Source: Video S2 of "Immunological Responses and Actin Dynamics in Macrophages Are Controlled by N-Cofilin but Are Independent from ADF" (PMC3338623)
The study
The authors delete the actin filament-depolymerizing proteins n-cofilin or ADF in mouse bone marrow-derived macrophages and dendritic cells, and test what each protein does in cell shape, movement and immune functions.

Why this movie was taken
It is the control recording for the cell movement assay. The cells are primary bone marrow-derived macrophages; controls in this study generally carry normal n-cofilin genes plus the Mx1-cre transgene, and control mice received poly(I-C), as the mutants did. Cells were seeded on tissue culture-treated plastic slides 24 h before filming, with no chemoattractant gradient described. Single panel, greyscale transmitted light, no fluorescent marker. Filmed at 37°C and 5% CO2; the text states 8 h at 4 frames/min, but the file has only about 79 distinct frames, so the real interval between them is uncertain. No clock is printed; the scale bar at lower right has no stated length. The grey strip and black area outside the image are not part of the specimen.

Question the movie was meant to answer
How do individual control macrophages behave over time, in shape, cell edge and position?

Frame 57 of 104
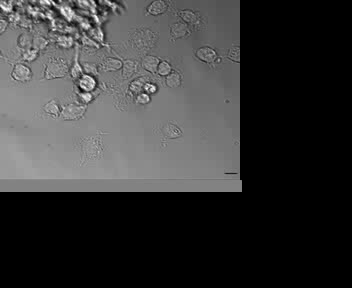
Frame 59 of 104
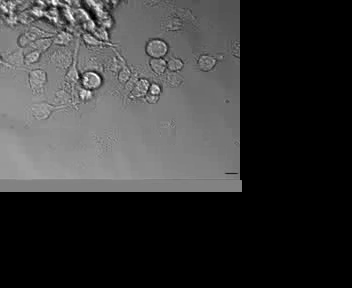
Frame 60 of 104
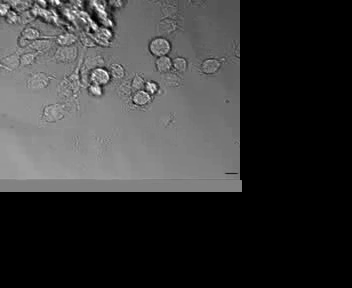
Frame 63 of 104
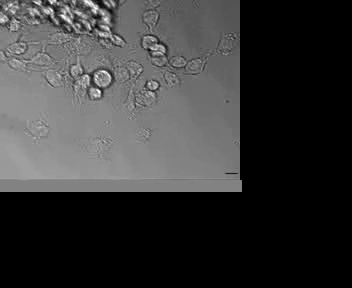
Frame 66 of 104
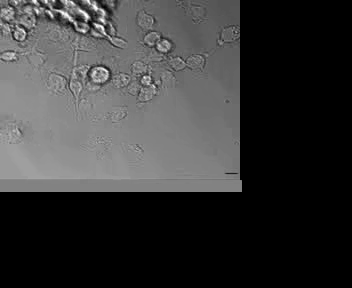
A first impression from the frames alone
A cell body shuttles along its own anchored arm, swapping front and rear. Seen: a body moves out from the cluster (56-70), returns (73-75), emerges again (85-94) and returns (96-101), with the arm lengthening on whichever side the body leaves. The ends of the arm move much less than the body. Known: myosin II tension can draw a cell body toward the stronger adhesion, and polarity can flip when one front stalls. Inference: this resembles bead-on-a-string oscillation between two persistent grips, with weak adhesion disassembly limiting net travel in cells expected to have normal ADF/cofilin. That matters because displacement would then underestimate motility in the control baseline. Continuous identity is only moderately secure, since other bodies cross at 89-94.

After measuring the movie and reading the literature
Cells shuttle on a tether, without fixed anchors
At one site in a film of normal mouse macrophages, a cell body moves out from a clump and back twice along a thin arm, but in one of the two returns the arm's outer tip came back with it and it is not certain that one cell made both trips, so ordinary protrusion and retraction fits better than a bead sliding between two fixed grips.

The tests that would settle this cannot be run on these files: nothing labels one cell through frames 75-85, and nothing measures force or adhesion. What follows concerns one site in one movie.

A macrophage body does leave the cluster and return twice. The returns run over frames 69-74 and 95-100, with an outward leg at 85-92. Steps are smaller than a cell diameter within each leg, so this is real movement. Repeated frames only slow the film.

A bead on a string between two persistent grips needs ends that hold still and arms that trade length. The evidence is mixed. For it: the outer tip moved somewhat less than the body (spread 13.0 against 17.4 px, ratio 0.77, 95% 0.67-0.88), the upper end hardly moved along the arm (SD 3.9 px), and arm lengths traded in 2 of 3 measured legs, the second of these marginally. Against it: in the first return the body came in 34 px and the tip 42 px, together (r 0.96, five frames), so the lower arm did not lengthen. By frame 74 the arm was beaded and ended nearer the cluster, and it then grew out again. That looks like release and regrowth, although detachment itself was not proved.

One visual cue misleads. The dark hook where the arm often seems to end also appears, with a C-shaped mark and a dot, in the mutant movie of other cells (correlations 0.86-0.91, blank patches 0.44-0.45). It is in the optics, not on the plastic.

Nor is it secure that one cell made both trips. At 75-82 the body is merged with the cluster, and other cells touch the tip repeatedly. On the one neighbouring arm inspected, two bodies sit at opposite ends at frame 89. I put about 40% on different cells.

Two-ended cells that reverse and oscillate are known (PMC11062138; PMC5436877; PMC9395190); only the setting is new. The source paper calls the movie random protrusion and retraction, and its Fig 4B tracks follow other cells. Whether tethered cells entered Fig 4A is not stated in the passages I read, so an effect on the control baseline is untested. The other movies cannot test the behaviour.

Verdict: shuttling is partly confirmed. Fixed outer anchors are contradicted by one of two returns, and weak adhesion disassembly, myosin tension and any cofilin role are untested. A sparse membrane label through frames 75-85 would settle identity; cutting the outer arm would test tension.

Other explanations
(1) One cell as a bead on a string between two persistent grips. For: out 2 and back 2 (2 of 3 legs) and the steady upper end. Against: back 1, and an outer tip that moved over a 42 px range in y. About 20% for shuttling between semi-stable ends; the clause about weak adhesion disassembly has no measurement behind it.
(2) Different cells use the same route in turn. For: a separate cell touches or sits at the tip at 26, 32-34, 73, 81-86 and 91-96; the body is merged with the cluster at 75-82; a second arm has two bodies at opposite ends at frame 89 after an outer body alone was clear at 80-86 (1 arm). Against: a rim body with the arm can be followed at its base through 75-85. About 40% that the two excursions involve different cells; this overlaps with the main explanation and with neither is it exclusive.
(3) Passive towing by the moving cluster. For: the cluster edge recedes. Against: out 2 runs the other way. Under 10% as sole cause.
(4) The hook as a real anchor. Excluded: it is also in S3.
(5) Nanotube-like tether between cells. Not testable without a membrane label.

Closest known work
Nearest opened: PMC11062138, review of 1D migration: oscillating protrusions at both ends, direction reversals, clutch/stick-slip mechanism. Same: two-ended elongated cells that reverse. Differs: engineered lanes, mainly mesenchymal cells. What is left as new is only the setting: a macrophage tethered to a cluster on plain plastic, 1 site.
PMC3338623 (source, opened in passages): same movie; random protrusion/retraction, not this cell.
PMC5436877 (opened): melanoma cells with two lamellipodia in antiphase on posts, with a competition model. Differs: tumour cells, no tether.
PMC9395190 (opened): 'non-migrating' cells move back and forth about a central position in a cell-derived matrix; contraction periods of minutes.
PMC4848558 (opened): Rho and tail retraction in monocytes and macrophages; no shuttling in the passages read.
PMC5788888, PMC6787037 (abstracts only): nanotubes in myeloid cells.

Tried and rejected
My first draft said the tip moves as much as the body; a check goes against that (ratio 0.77, 95% 0.67-0.88), so it is withdrawn and the likelihood of my explanation lowered from 75% to 60%. A kymograph shows the body from frame 69 on but is too crowded earlier. A texture measurement to date tip detachment at frame 74 was uninformative. A first search for the hook in S3 with a +/-12 px window failed; the true shift is 25 px. Real time and length were not assigned (uncertain interval, unlabelled scale bar). PMC4215254 was not available.

